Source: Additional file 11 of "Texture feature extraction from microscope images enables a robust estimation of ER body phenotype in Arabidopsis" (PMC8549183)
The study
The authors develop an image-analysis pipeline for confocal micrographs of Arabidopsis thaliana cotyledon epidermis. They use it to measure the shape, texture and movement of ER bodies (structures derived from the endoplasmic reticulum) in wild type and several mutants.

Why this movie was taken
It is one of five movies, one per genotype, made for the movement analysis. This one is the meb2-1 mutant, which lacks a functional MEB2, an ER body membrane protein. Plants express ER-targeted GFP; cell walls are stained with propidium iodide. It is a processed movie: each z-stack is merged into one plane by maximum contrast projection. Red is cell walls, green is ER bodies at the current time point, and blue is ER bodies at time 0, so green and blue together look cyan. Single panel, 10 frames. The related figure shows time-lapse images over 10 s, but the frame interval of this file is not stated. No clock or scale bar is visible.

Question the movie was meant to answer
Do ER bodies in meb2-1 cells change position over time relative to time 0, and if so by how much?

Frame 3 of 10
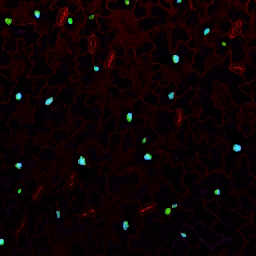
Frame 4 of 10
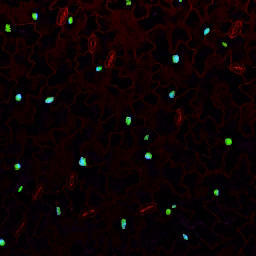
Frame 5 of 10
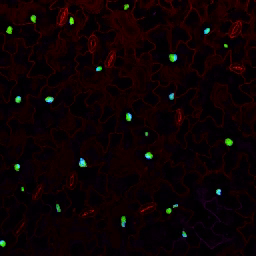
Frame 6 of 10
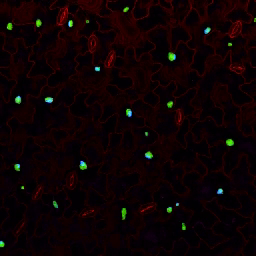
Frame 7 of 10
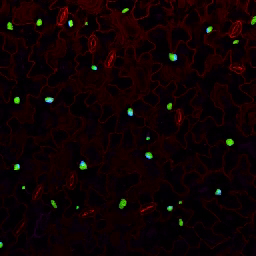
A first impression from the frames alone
The small member of the pair and a medium body seem to travel toward each other before the final two-lobed body forms. Seen: the small member moves away from the lower stoma in lengthening steps through frames 6-9, and appears to be the small body present at frame 9. A medium body nearer the far margin moves the opposite way in frames 8-10. At frame 10 a two-lobed body lies near their meeting region and another small body lies further up. Inference: opposing transport may have brought two bodies into contact. The notes described the encounter but did not link it to the earlier pair. The last assignment is ambiguous, because the small body further up could be the traveller.

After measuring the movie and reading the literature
Two ER bodies converge and may touch
In one plant epidermal cell region lacking MEB2, a small and a medium ER body move toward each other, and the last frame shows one two-lobed spot about as bright as both together; whether they touched, fused or only overlapped in the flat projection cannot be told.

What cannot be tested comes first. The movie is a flat projection ending at frame 10, so depth, contact and fusion are out of reach, and the other four movies cannot show whether the event repeats. This is one event in one movie.

ER bodies ride on a moving endoplasmic reticulum, so two will sometimes meet. Here the approach is real. The small body beside the lower stoma moves right and up in lengthening steps of 2.4, 3.6, 6.1 and 7.1 pixels, while a medium body leaves its place and moves left. Their gap falls from 44.7 to 16.7 pixels; of 139 pair windows in the movie, only this one closes by 20 pixels or more. Drift and repeated frames are excluded.

In frame 10 a two-lobed body appears near the meeting region, with a faint small body further up. The lobed body is 1.51 times as bright as the medium body, where single bodies almost never exceed 1.26 between frames, and close to medium plus small. The measure sees a known case: the touching pair of frame 1. So a second body has probably joined it, and the traveller is the nearest candidate, at about 65%.

Several measurements go against this. The small body's own brightness varies twofold, so the match is loose: predicted 5883 +/- 382, observed 6444. The lobe shape fits two medium copies as well as a medium and a small one. The upper faint body must be a newcomer, although newcomers are few, 4 others in the movie and none in this cell region. It also lies roughly along the traveller's heading. If it is the traveller, it jumped 25.5 pixels, where the 99th percentile is 9.8, and the medium body's brightening needs either an unseen partner or double imaging during a slow z-stack. Faster bodies are not brighter in general (rho 0.05, p=0.50), but no other step is as long, so these alternatives keep about 30%.

Overlap is not joining. Between frames 1 and 3 the same small body overlaps its larger neighbour and separates, 1 of 1 such cases. Cause and any role of MEB2 are untested.

The paper measures displacement and reports less movement and round, aggregated bodies in meb2-1. Its Fig. 5 meb2 column, opened in full, shows another field or crop; Fig. 1 and Additional files 2 and 4 hold no contact measure. The nearest opened paper shows motile leaf protein bodies exchanging contents through the ER; encounters without fusion are well studied for mitochondria. What remains new is a single ambiguous example, ordinary in kind.

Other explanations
1. Traveller is the upper body (208,176), and an unseen body joined the medium one (about 15%). For: heading about 48 degrees against 40 the step before; brightness 1060 resembles the traveller in frames 6-7; no new upper body needed. Against: 25.5-px step, where the 99th percentile of links is 9.8 px, and an unseen partner of about 2100 units is needed.
2. Traveller is the upper body, and the two lobes are the medium body imaged twice in a slow z-stack (about 15%). For: lobes lie along its last and largest step (14.7 px); medium + medium fits as well; flow here may be accelerating, making a 25-px step less odd. Against: brightness does not rise with step length (rho 0.05, p=0.50, n=172, event included), and the two other steps near 10 px have ratios 0.88 and 1.10. No other single body shows such a 51% rise, but no other step is as long, so this is not excluded.
3. Overlap at different depths without contact: inside the lead reading and not separable, because the movie is a projection.
4. Lasting fusion: below 10%, also inside the lead reading; no later frame. The 1 earlier overlap of this small body resolved.
5. Drift, repeated frame or chance threshold: excluded. Remainder about 5%: other.

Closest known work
Nearest opened: PMC4876836 (passages). Induced protein bodies in tobacco-type leaf expression remain connected to the ER, are proposed to move by actomyosin, and exchange contents through the ER, shown by photoconversion. Same: motile ER-derived bodies in leaf cells. Differs: synthetic bodies, no meb2-1. What is left as new is only one example of two natural ER bodies converging in meb2-1.
PMC8549183 (source, opened in parts): displacement by genotype, no encounters.
PMC8136767 (passages): Arabidopsis mitochondrial encounters counted as proximity, with fusion rare; different organelle.
PMC3498303 (passages): ER body continuous with ER, ER streaming, ER aggregates in ermo3; no pairwise encounter in the passages.
PMC6959254, PMC10279885: ER body formation; none found in the passages. PMC4691101: actin-dependent transport; none found in the passages.
PMC13012880, PMC13680970: not opened, title and opening only; organelle motility in plant cells.

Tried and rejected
Lobe-shape fitting to name the partner: medium + medium fits as well. Assigning which lobe is small: 0.069 against 0.078, too close. Wall check: only 2 of 3 control lines registered a wall, so it supports but does not prove one cell. Merge counts in other movies: uninformative. Blue as an origin label: almost absent at vacated time-0 sites (15 falling to 4) yet about 30-50 on bodies outside them, so not used. A link of (207.6,193.6) to (208.1,176.1), 17.5 px, is a size mismatch from the automatic linker (28 to 8 px) and was rejected. Physical speeds: not given; interval unstated.

